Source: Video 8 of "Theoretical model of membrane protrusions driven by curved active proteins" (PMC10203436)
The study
The authors simulate closed membrane vesicles carrying curved protein complexes that recruit actin and push on the membrane, ask what shapes result, and compare some of the simulations with live cells.

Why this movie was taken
It is one of four experimental movies (S5 to S8) accompanying the lattice light-sheet figure. It shows a living human U251 glioblastoma cell in which IRSp53, a curved membrane protein, was knocked out and replaced with GFP-IRSp53 (green). Actin filaments are labelled with mCherry-lifeact (red); overlap looks yellow or orange. The two panels, split by a black bar, appear to be an xy section roughly parallel to the plasma membrane (left) and an xz section of the same region (right). The file has no caption; it is probably a close-up of one of three regions (periphery, middle or centre of the cell), but which one is unsure. There are 200 frames; the frame interval is not stated and no clock or scale bar is visible.

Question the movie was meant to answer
How do the IRSp53 and actin signals at the cell surface, and any protrusions there, behave over time, and where does each signal lie?

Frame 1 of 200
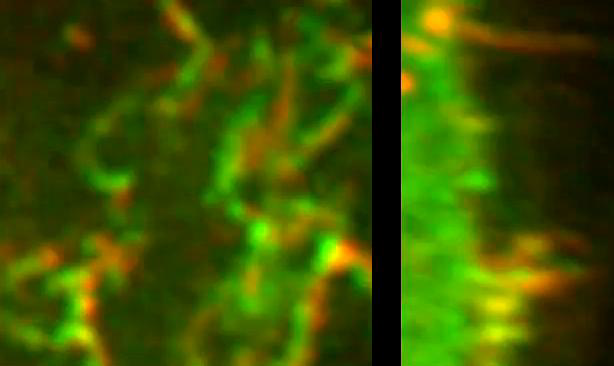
This is the surface of a living glioblastoma cell, where membrane shape and actin assembly can reinforce each other. From other work, IRSp53 binds the membrane through its I-BAR domain, which favours outward-bulging curvature, and it recruits actin regulators such as VASP, Eps8 and WAVE [PMC6351565]. Actin polymerising there would push the membrane out, and the new curvature could gather more IRSp53. The movie tests whether the two proteins do coincide on protrusions, and in what order they come and go.

The cell is already protruding. In the side section, GFP-IRSp53 fills the cell-body side, probably as a mix of cytosolic and membrane-bound protein. A long, thin, lifeact-rich process leaves a bright base, and a cluster of shorter projections lower down carries both signals near the cell, with actin dominating farther out. One small bump between them is mostly IRSp53, possibly an early or actin-poor protrusion.

In the section parallel to the membrane, which passes close to the bases of these protrusions, the cell shows short, curved, branching strands, probably ruffles or leaning protrusions cut across. The side section crosses the outer strands on the left, not the central group. IRSp53 seems to lie along one flank of the actin, but its displacement follows one direction whatever way a strand runs. In filopodia of other cells IRSp53 flanks the actin core on both sides [PMC6385187], so this one-sided layering is mostly channel misregistration; many strands probably carry both proteins together.

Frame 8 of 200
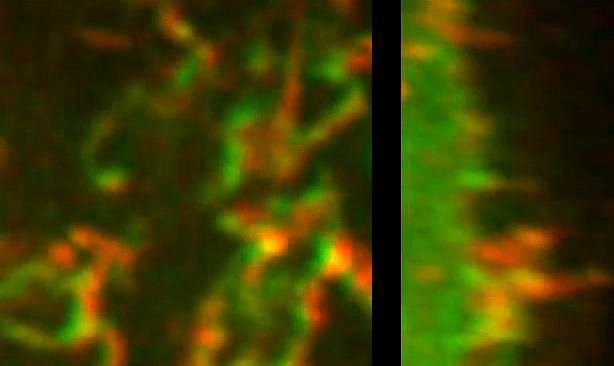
The cell is remodelling individual protrusions while most of its surface strands persist. The small IRSp53-rich bump noted earlier gains a thin extension that carries IRSp53 but almost no lifeact at frames 2 to 3. Lifeact rises along it at frame 4, while IRSp53 stays concentrated at the base. This fits a curved-membrane site that recruits actin regulators and then gains filaments. With isolated I-BAR domains in other cells, membrane can briefly protrude ahead of actin before filaments fill it [PMC2682576]. It is one example, however, and the outer piece of the extension appears separately at frame 2 before joining the bump at frame 3, so the process also partly tilts or sweeps into the section.

Actin also builds up in the lower cluster, where one projection lengthens into a fine point, and along a strand in the parallel section, where a lifeact-rich spot appears by frame 6. Meanwhile, the long upper process shortens and its bright base fades, through retraction or by leaving the plane. The drop in GFP across the whole cell after frame 1 is too abrupt and uniform to mean IRSp53 loss, so I discount it.

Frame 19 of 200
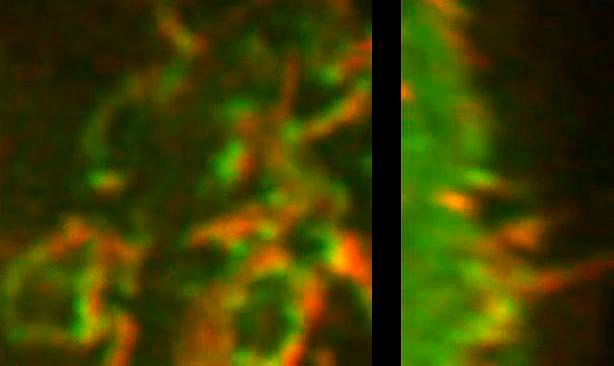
The cell is now bending its surface strands into closed loops, more like curved, cup-shaped ruffles than isolated spikes. In the parallel section, an actin-rich strand extends sideways while the bright junction beneath it disperses. By frame 19 a ring encloses a signal-poor centre below it, and another loop has rounded up at the lower left. Walls rising around a hollow would look like this; whether they go on to engulf fluid cannot be judged here.

IRSp53 forms a ring of its own that coincides closely with the actin wall once the steady displacement between channels is allowed for. The wall therefore seems to carry both proteins, and the extra actin outside it on one side belongs to a broad neighbouring patch. Nearby, an elongated IRSp53 strand condenses and gains moderate lifeact by frames 15 to 18, possibly actin recruitment, though a shift in section could also do this.

In the side section, the cell margin bulges modestly and the long lower process swings and keeps its lifeact-rich shaft, while the upper process disappears. Lifeact spots inside the margin come and go within a frame or two (frames 13 to 14 and 19), as small moving compartments crossing the section would, though their origin is unclear.

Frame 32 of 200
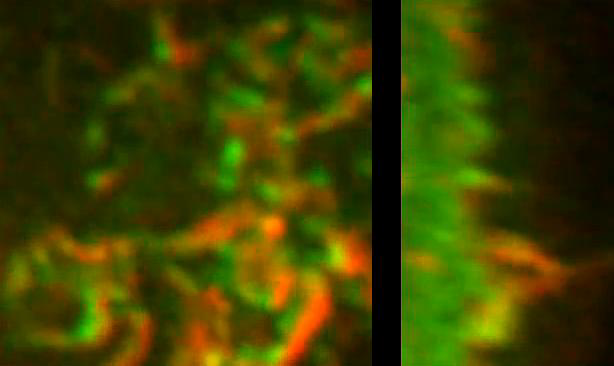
The cell brings IRSp53 and actin together in two compact spots that IRSp53 then leaves first. Beside the central strand, a junction that already holds IRSp53 brightens in both signals together from frame 20 to 24; IRSp53 then falls by frame 28 while lifeact stays high. At a second spot nearby, IRSp53 rises from about frame 19 and lifeact follows strongly only at frames 26 to 29, after which IRSp53 fades. The second spot is the clearer case of IRSp53 first. Curved-membrane complexes recruiting actin could produce this, as could protrusions sliding through the section, with an IRSp53-rich base and an actin-rich shaft.

The elongated IRSp53 strand above loses much of its lifeact by frames 24 to 27 and recovers it by frame 33, while its IRSp53 changes little. IRSp53 enrichment therefore does not fix the amount of actin there.

The central loop was transient, not a cup that closed. Its upper wall breaks up while one side condenses into a thick actin bundle, and a smaller actin loop forms above.

In the side section, two lower processes converge at their outer ends, perhaps by zippering or merely overlapping. The IRSp53-based spike between them and the upper margin persists, with lifeact toward its tip.

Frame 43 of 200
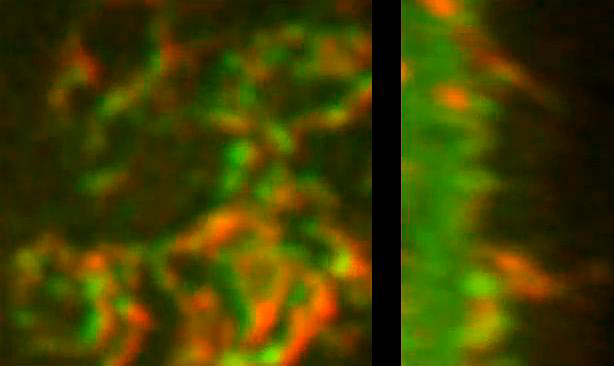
The cell raises or swings a new actin-rich process at its upper margin, without the IRSp53-first order seen earlier. In the side section, lifeact thickens along the margin by frame 36, when a faint thread already lies farther out; by frame 43 they form a long tapered process with no obvious IRSp53 cap or base. Because the thread appears before the shaft connects to it, a filopodium tilting into the section is as likely as growth from the margin. The middle spike meanwhile shrinks to a blunt, mostly IRSp53 bump, so its curved base outlasts its actin tip. The converged lower processes thin to one main shaft, and a compact IRSp53 spot appears beside its base by frames 42 to 43, too recently to interpret.

In the parallel section, a thin mixed strand and the central actin bundle come to border a small hollow, another partial loop. The elongated IRSp53 strand keeps its IRSp53 together with moderate lifeact, so the earlier loss of actin there was only a dip. A faint upper-left strand gains lifeact and bends into a hook. It lies level with the new process in the side section, so the two are probably cuts through the same fold.

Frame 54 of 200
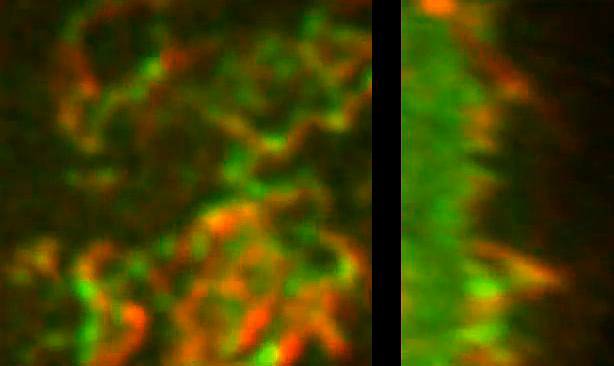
The cell builds an arch that carries both proteins, and their balance then shifts. In the parallel section, a lifeact-rich strand arches over the small hollow by frame 45 to 47. Allowing for the steady displacement between channels, IRSp53 already follows the same curve faintly from about frame 44, next to a compact patch of both proteins at one end. By frame 54 lifeact has weakened while IRSp53 persists, so the arch looks richer in IRSp53. It therefore does not show actin arriving first; losing filaments from a membrane that keeps its IRSp53 would look the same. The neighbouring IRSp53 strand contracts toward the arch. The crossing strand above becomes a continuous zigzag with IRSp53 brightest at two bends, fitting curvature preference. Lower down, lifeact patches replace an IRSp53-rich strip between actin bundles.

In the side section, the compact IRSp53 spot persists at the base of the lower process, making a stable base more credible. Two lifeact limbs now meet at that process's tip. The middle IRSp53 bump regains lifeact near its tip by frame 54, perhaps renewed recruitment at a surviving curved base. Another lifeact-edged bump appears above it, while the upper process loses its long taper.

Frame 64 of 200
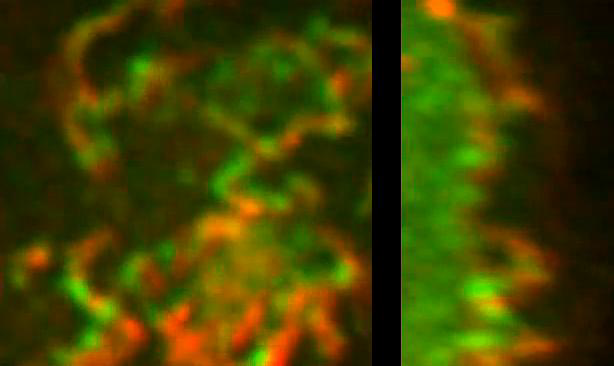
The cell adds actin at two sites linked to IRSp53, but only one shows a clear order. In the parallel section, the junction above the central bundle brightens in both signals together at frames 55 to 59 and becomes a second bright actin spot, while IRSp53 remains in the strand above. The neighbouring bundle may simply have spread into it. Below, an actin ring fills with diffuse mixed signal, consistent with a wall tilting into the section or its network dispersing. The upper-left hook opens into a branched strand as its limbs shift together.

In the side section, the lower process bows and blunts around a signal-poor gap, as a bending filopodium or a ruffle edge might; its IRSp53-rich base persists. Below it, an IRSp53 extension appears at frame 56 to 59 with almost no lifeact. A lifeact-rich spike then rises nearly in the same place from frame 61 and is strong by frame 63, a lag of about two to three frames. This is one of the clearer IRSp53-first sequences, although the extension drifts sideways as it fills. The middle bump loses its regained lifeact, so that renewal was brief. Just above it, IRSp53 concentrates behind an existing lifeact edge, so actin can also be present before IRSp53 gathers.

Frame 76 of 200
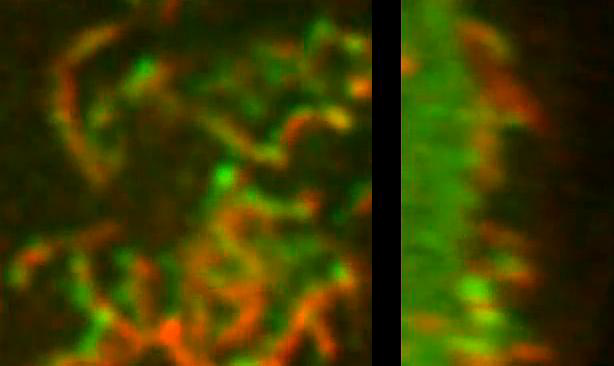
The cell concentrates IRSp53 far more than actin at a site that earlier gained both. In the parallel section, the IRSp53 strand above the central bundle contracts into a compact spot, the brightest IRSp53 in the whole section by frame 69 to 76, while the two lifeact spots beneath it spread into curved strands. Lifeact at the cluster increases only modestly and remains ordinary beside nearby bundles. IRSp53 may be clustering on a shrinking curved patch, or the strand may be turning end-on to the section. Beside it, IRSp53 brightens by frame 74 along a strand that already carried lifeact, so actin can be in place before IRSp53 peaks. The diffuse patch below resolves into winding strands, favouring a folded wall or reorganising network over simple actin loss.

In the side section, the upper process becomes a broader lifeact-rich wedge, perhaps a ruffle. Below it, the IRSp53 concentration fades while its lifeact edge remains, so actin can outlast IRSp53 too. The lower process loses its continuous outline, yet its IRSp53-rich base persists.

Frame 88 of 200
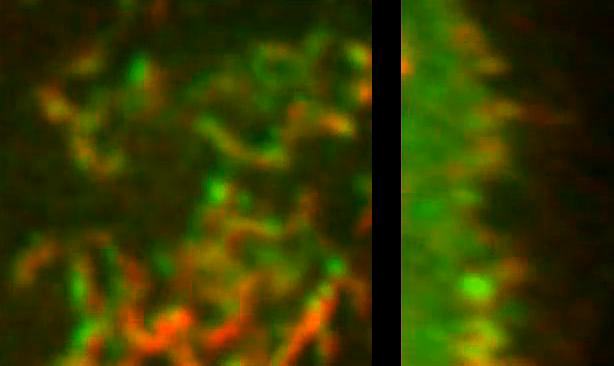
The cell keeps dense IRSp53 clusters in place while actin around them turns over, so the two proteins seem to have different lifetimes here. In the parallel section, the compact IRSp53 spot stays bright and elongates slightly; its lifeact rises a little until about frame 80 and then levels off, never approaching that of the bundles. Beside it, the continuous IRSp53 strand breaks into two beads by frame 84, while lifeact becomes more continuous along the same fold. Curved complexes may be clustering locally, or a folding edge may be leaving the section in places. Another IRSp53 spot stays at the end of a thick actin bundle throughout, fitting a stable curved end. The upper-left actin arc fragments by frame 88.

In the side section, the upper wedge collapses into short projections, and lifeact beyond the margin falls clearly from its level around frame 70. Below the wedge, a thin lifeact process extends by frame 86; by frame 88 its outer part is faint while a mixed base remains, suggesting brief protrusion or a filopodium sweeping through. Lower down, one IRSp53 base stays compact, but its neighbours become mixed with lifeact as the adjacent spike shortens, possibly actin retracting rather than newly recruited.

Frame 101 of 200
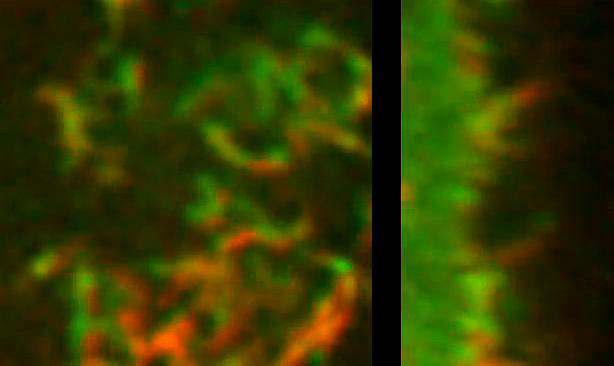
The cell disperses two long-lived IRSp53 clusters, so they now look like temporary assemblies rather than fixed bases. In the parallel section, the compact spot stays bright through frame 99, then becomes a dimmer, branched patch by frame 101, with only modest lifeact there. The curved patch may be unfolding, or an end-on strand tilting flat. The lower IRSp53 base in the side section dims and spreads along the margin at the same time. The IRSp53 spot capping the thick actin bundle stays compact, arguing against general blurring.

Actin meanwhile builds beside existing IRSp53: the mixed strand below the dispersing cluster becomes lifeact-rich at one end by frame 92 to 95 and joins its neighbour. The arc above gains lifeact at its lowest part by frame 97 to 101, while IRSp53 stays strongest along its left limb. Both fit local recruitment, but rotation of the folds could also do this.

In the side section, the thin upper process re-forms by frame 95 and then tilts, so it was not simply lost at frame 88. A lower oblique lifeact process appears detached before its inner part joins the margin, favouring sweep into the section.

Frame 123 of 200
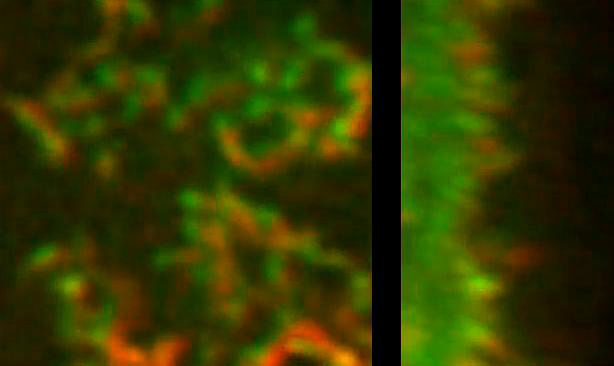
The cell reorganises its folds into a longer two-layered ridge, then partly breaks it up. In the parallel section, the zigzag below the dispersed IRSp53 cluster straightens by frame 108 to 112 and links with the IRSp53-capped end of the thick actin bundle. By frame 116 IRSp53 lines one flank and lifeact the other, as a membrane edge beside a filament network would; by frame 123 the ridge is patchier. The separation across this ridge exceeds the steady displacement between channels, so the two layers are probably real here, unlike in most other strands. The cap stretches into this link and fades while the bundle bends into an arch, so IRSp53 may be spreading along a lengthening edge.

Above, lifeact builds at one end of the crescent by frame 105 to 108, then spreads as the crescent curls into a nearly closed loop.

In the side section, the long processes shorten or fade, leaving mostly short projections. The lower IRSp53 base reconcentrates by frame 112 to 120, then weakens, and compact IRSp53 spots return at the ridge end; the dispersal noted at frame 101 was therefore reversible.

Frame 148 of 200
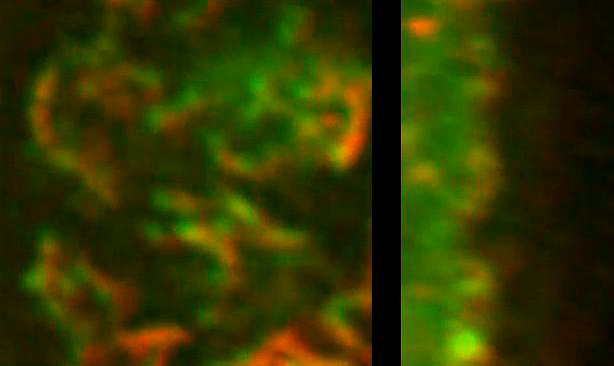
The cell is withdrawing its long processes while joining short folds into broader curved walls. In the side section, thin lifeact-positive processes still come and go until about frame 135; from about frame 139 only blunt, mixed bumps remain, the end of a decline in lifeact beyond the margin that runs through this interval. Protrusion seems to be losing ground to retraction here, unless the processes tilted away.

In the parallel section, the upper-left diagonal strand and a small strand below it, with IRSp53 at its upper end, join by frame 140 to 144 into one long arc that carries both proteins and then becomes lifeact-rich along its upper part. Across the field, a cup-like fold thickens its outer actin wall from frame 135, with IRSp53 narrowing to its lower end. The central ridge splits into short oblique strands.

IRSp53 condenses into a round, bright cluster at the lower margin by frame 148, without matching lifeact. A compact lifeact spot enters the section deep in the cell at frame 143 and moves slowly within it to frame 148. Spots like this have come and go through the whole movie so far, and a whole-cell movie from the same study shows rounded, double-labelled spots scattered through the cell body, so an internal compartment is more likely than another surface fold.

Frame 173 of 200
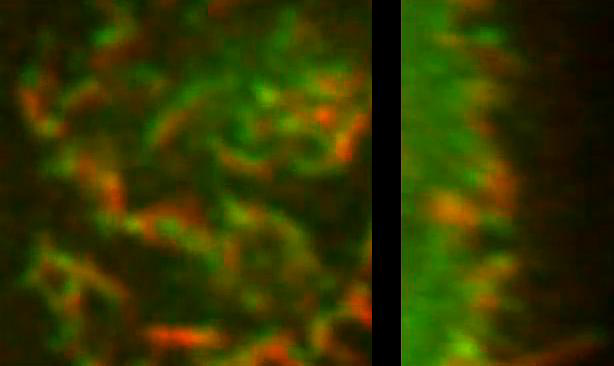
The cell resumes protruding, so the retraction suggested at frame 148 was temporary or partly due to tilting. In the side section, a blunt mid-margin bump gains lifeact from about frame 157 and becomes a lifeact-rich wedge by frame 165 to 169, and short projections return above and below it. A long lifeact process also appears near the lower margin, but its faint outer part is visible at frame 165 before it is clearly joined, so a filopodium sweeping into the section is likely. The round IRSp53 cluster beside it stayed bright to about frame 154 and had shrunk by frame 163, perhaps a spent base or one leaving the plane.

In the parallel section, two central strands curl together by frame 156 to 161 into a small loop. Its lower limb carries both proteins and its upper limb is richer in lifeact, so the apparent IRSp53 core between two actin layers is mostly the steady displacement between channels. IRSp53 then condenses at the fold's outer end by frame 169, fitting a preference for curved ends. The long left arc breaks by about frame 161, and its lower piece becomes lifeact-rich and meets that end by frame 173, making a new chain of folds.

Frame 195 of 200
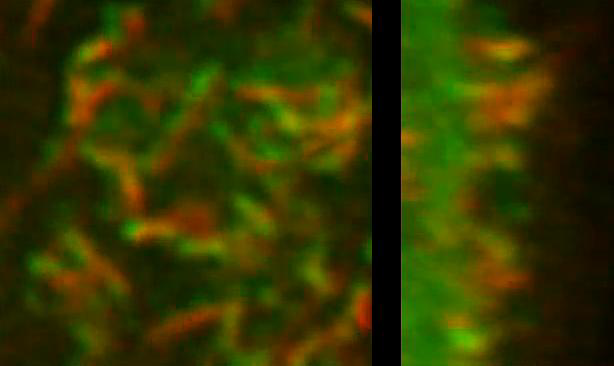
The cell makes its broadest late protrusion here, confirming that the retraction suggested at frame 148 did not last. In the side section, a mixed IRSp53–lifeact bump and a lifeact spot below it (frame 177) become a tapered, lifeact-rich projection by frame 180. It widens into a wedge by frame 184 and persists, while the thin process at its tip fades after frame 188. IRSp53 stays mainly toward the base, fitting a ruffle pushed by branched actin with a brief filopodium at its edge; because both signals were there at the start, this does not settle the order. Just above it, a compact projection does show an order: IRSp53 rises at frames 186 to 188, and lifeact overtakes it from about frame 190, then extends farther out. Below, the earlier wedge gives way to a signal-poor hollow edged by lifeact inside and faint IRSp53 outside, perhaps a curled fold.

In the parallel section, the upper-left strands link into a curved wall by frame 184 to 188, and a long lifeact-rich process then trails from it. The oblique strand straightens, and IRSp53 concentrates at one end by frame 195, again favouring an edge or tip. The large lower fold breaks up, so remodelling remains local.

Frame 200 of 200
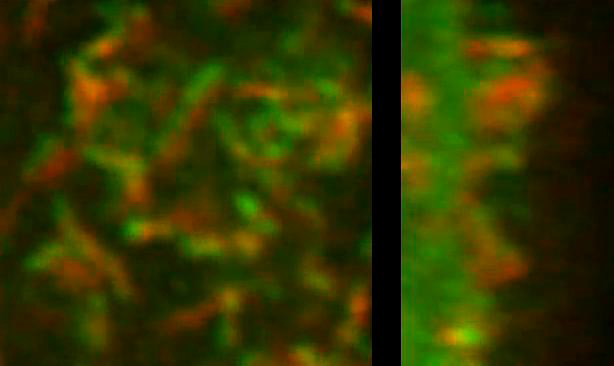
The cell ends still remodelling, with no single order between IRSp53 and actin at its individual sites. In the side section, the broad wedge persists and its lifeact concentrates along its upper part from frame 197, suggesting that filaments are being reorganised within a stable ruffle. At the lower margin, a compact IRSp53 cluster outlasts its lifeact at frame 197 to 198, then partly regains it by frame 199 to 200. That fits renewed recruitment at a surviving curved site, though actin was there before.

Deeper in the cell, a lifeact-rich hook curves around an IRSp53-containing centre at frame 198, then becomes a brighter patch. Deep lifeact spots have come and gone throughout, so this could be actin on an internal compartment; a fold of another surface remains possible, and no uptake is seen.

In the parallel section, IRSp53 condenses at one end of a short strand without matching lifeact. The oblique strand carries both proteins along its length, with IRSp53 strongest at its upper end; its apparent two-layered flanks follow the steady displacement between channels. The upper-left wall's long actin tail shortens into a thicker rod. Overall, the proteins share most folds, but IRSp53 and lifeact peak at different points along them and can persist independently.

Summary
This glioblastoma cell keeps reshaping its surface as folds and processes gain and lose actin. In other work, IRSp53 binds outward-bulging membrane and recruits actin regulators, so curvature and actin assembly could reinforce each other. Here the proteins share most folds but peak at different points along them. At frame 1 the cell has long lifeact-rich processes and IRSp53-rich bumps. By frame 4 one IRSp53-positive extension gains lifeact, and by frame 19 surface strands curl into transient loops. Further sites at frames 19 to 29, 56 to 63 and 186 to 190 fit IRSp53 arriving first, while others brighten in both together (frames 20 to 24, 55 to 59). A compact IRSp53 cluster with only modest lifeact lasts from about frame 69 to 99, then disperses. A two-layered ridge forms by frame 116 and splits by frame 148. Lifeact beyond the margin declines from about frame 70 to a low around frames 139 to 157. Protrusion then resumes, producing a lifeact-rich wedge that persists from frame 184 to 200. The whole pattern turns over, yet the cell margin stays broadly in place.

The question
The movie answers partly. Location is the clearer part in the side section: lifeact dominates outer shafts and wedges, while IRSp53 is commoner at bases (frames 1, 43, 76 and 200). In the parallel section, IRSp53 is displaced from lifeact by one constant amount and direction throughout, whatever way a strand runs. Most side-by-side layering there is therefore channel misregistration; the ridge at frames 108 to 118 is an exception, with a separation larger than this. Once the displacement is allowed for, most strands carry both proteins. On order, single sites differ, but across the parallel section IRSp53 changes tend to precede lifeact changes by about one to two frames, in every part of the movie and also in the two other close-up movies. In the side section the lead is about two frames near the margin and under half a frame in outer shafts. A delay between recording the two colours could contribute, as could protrusions sweeping through the section, so this supports IRSp53 leading without proving recruitment. Each protein can outlast the other. Without a time or length scale for this file, rates and sizes cannot be given.

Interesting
First, dense IRSp53 clusters persist with modest or little actin (frames 69 to 99, 148 to 154). IRSp53 can be held autoinhibited by 14-3-3 [PMC6351565], or may lack partners there, or a fold may be standing end-on. I am moderately sure of the mismatch, less of its cause. Imaging VASP or Eps8 with a membrane dye in full volumes, and testing SH3 mutants, would help.

Second, IRSp53 repeatedly condenses at strand ends and bends (frames 54, 169, 195), perhaps by curvature sorting. Confidence is low to moderate, because extra membrane in the section would also brighten these sites. Normalising IRSp53 to a membrane dye and comparing I-BAR mutants would test this.

Third, compact lifeact spots cross the section deep in the cell throughout the movie (for example frames 13, 19, 143 to 148), and the whole-cell movie shows rounded double-labelled spots across the cell body. They are probably internal compartments. In other cells IRSp53 is needed for a clathrin-independent endocytosis that ends with a burst of actin [PMC5943408], but no spot is seen forming from a surface loop here, so that link is a guess. Fluid-phase dextran with volumetric tracking would test it.

